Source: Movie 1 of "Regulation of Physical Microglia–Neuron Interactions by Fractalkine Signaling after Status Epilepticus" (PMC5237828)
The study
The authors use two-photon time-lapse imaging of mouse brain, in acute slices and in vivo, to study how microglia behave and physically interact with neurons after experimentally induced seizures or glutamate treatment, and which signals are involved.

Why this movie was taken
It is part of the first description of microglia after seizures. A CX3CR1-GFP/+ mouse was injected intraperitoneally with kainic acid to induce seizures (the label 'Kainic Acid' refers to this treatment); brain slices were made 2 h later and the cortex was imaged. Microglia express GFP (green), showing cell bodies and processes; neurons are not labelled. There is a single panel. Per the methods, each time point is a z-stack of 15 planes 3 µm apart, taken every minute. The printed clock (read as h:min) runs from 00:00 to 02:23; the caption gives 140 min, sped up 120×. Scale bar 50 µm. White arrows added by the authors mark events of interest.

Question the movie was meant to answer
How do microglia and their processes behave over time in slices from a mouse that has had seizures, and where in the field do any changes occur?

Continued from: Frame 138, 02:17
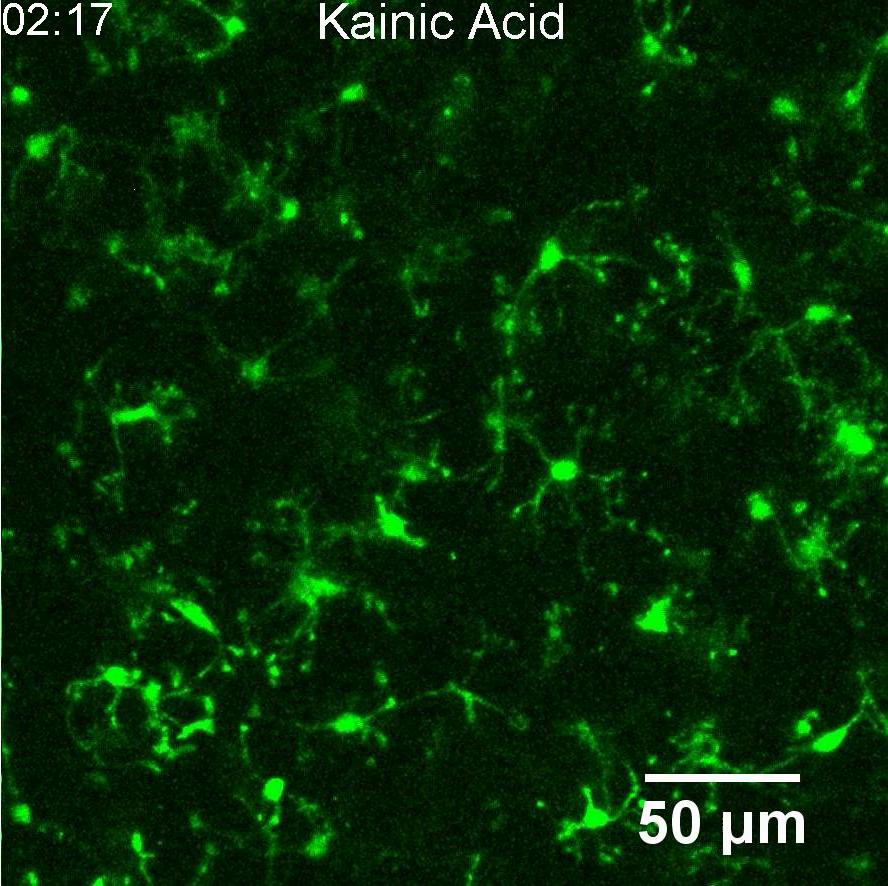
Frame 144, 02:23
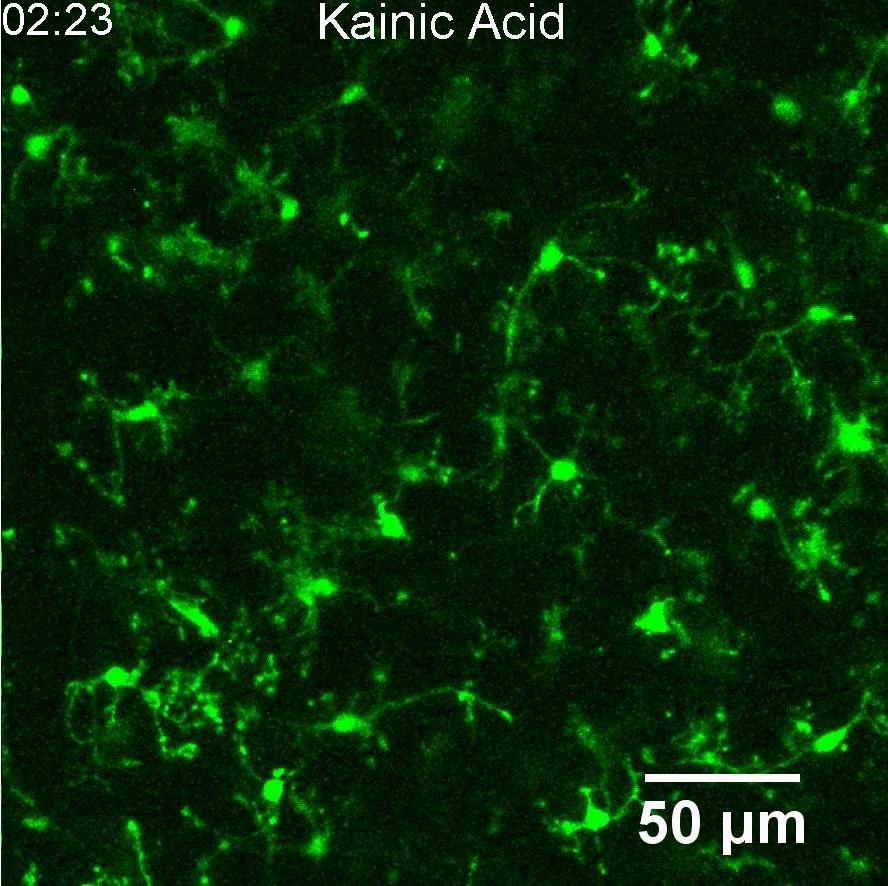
The close pair at the lower left rapidly rebuilds its thick arms into a fine meshwork. The arms persist to about 02:20, bound a dark space roughly 15-20 µm wide by 02:21, and become a lattice of short twigs across it at 02:22, which loosens into puncta by 02:23. Cytoplasm and actin stored in the stout arms are probably redeployed into many thin protrusions, perhaps over the surface of an unlabelled cell. The lattice resembles the rosette that came before the compact ball at the upper site, but the movie ends before any ball could form. Fine tips also multiply toward the neighbouring elongated cell, so both may be answering a local cue, though the source is unseen.

The upper-central shaft's first 30-35 µm becomes smooth and continuous again, so its beading was reversible. Tips at the upper convergence site shift but do not condense.

Across the movie, anchored microglia make brief, scattered convergences, without one tissue-wide focus. Without a seizure-free slice here, seizure effects cannot be separated from slicing.

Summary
Microglia survey cortex from anchored somata by extending and retracting GFP-filled processes, probably through actin turnover. At 00:00 most cells carry branched arbors. Against this constant remodelling, processes repeatedly converge: fine twigs gather at one point, condense into a ball a few micrometres across and reopen. This happens below an upper cell at 00:15-00:20 and again about 12 µm away at 00:31-00:35, then in the upper right from 00:39, fading by 01:00. At a gap beside a bushy cell it happens at 01:31-01:32 and again at 01:58-02:03. Between the upper-central cell and its right-hand neighbour a cluster forms around 01:38, compacts at 01:47 and loosens by 01:53, leaving bulbous tips.

Long processes also come and go. A lower-left elongated cell links with the close pair around 01:13-01:23 and again near 02:08. The central pair's process loses its outer thread and shrinks to about 10 µm by 02:17. At 02:21-02:23 the close pair rebuilds thick arms into a fine meshwork. Most somata keep their positions. Some apparent branch loss and soma appearance probably reflects focal drift.

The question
The movie answers this partly. Microglia stay put, remodel continuously and converge briefly at scattered sites, in the upper field, upper right, centre-left and beside the upper-central cell, with no tissue-wide focus. Neighbouring cells withdraw processes at the same time, which favours local cues over a global one. In other slices, NMDA-receptor activation releases purines that elicit such convergence through P2Y12 [PMC5770428]; neither was measured here. The movie cannot show that seizures cause convergence, because there is no seizure-free slice and slicing itself activates microglia. The paper's glutamate-treated slice shows similar events without seizures. Nor can this movie show neuronal contact, because neurons are unlabelled.

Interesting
First, convergence repeats at the gap beside the bushy cell, about 5 µm apart and half an hour apart. A branch from the central pair joins only the first time. One structure may release a cue repeatedly, or the bushy cell's remaining tips may simply recondense. I am fairly sure of the repeat, unsure of its cause. Imaging neuronal calcium and an extracellular ATP sensor, with and without P2Y12 block, would test this.

Second, a process tip near the central pair swells and reopens repeatedly (00:32, 00:49, 01:05, 01:23), so bulbs can be reversible stores of cytoplasm and actin rather than degeneration. I am fairly sure of the cycling, unsure of the contents. An actin reporter and a membrane marker, compared in control and seizure slices, would separate storage, engulfment and slicing stress.

Third, the upper-central cell's descending shaft, about 75 µm long at 01:59, runs into a strand that was already there before the shaft reached it at about 01:01, and parts remain at 02:23. It may track an unlabelled dendrite or vessel. I hold this weakly, since its lower part could belong to another cell. Labelling sparse neurons and vessels would test it.

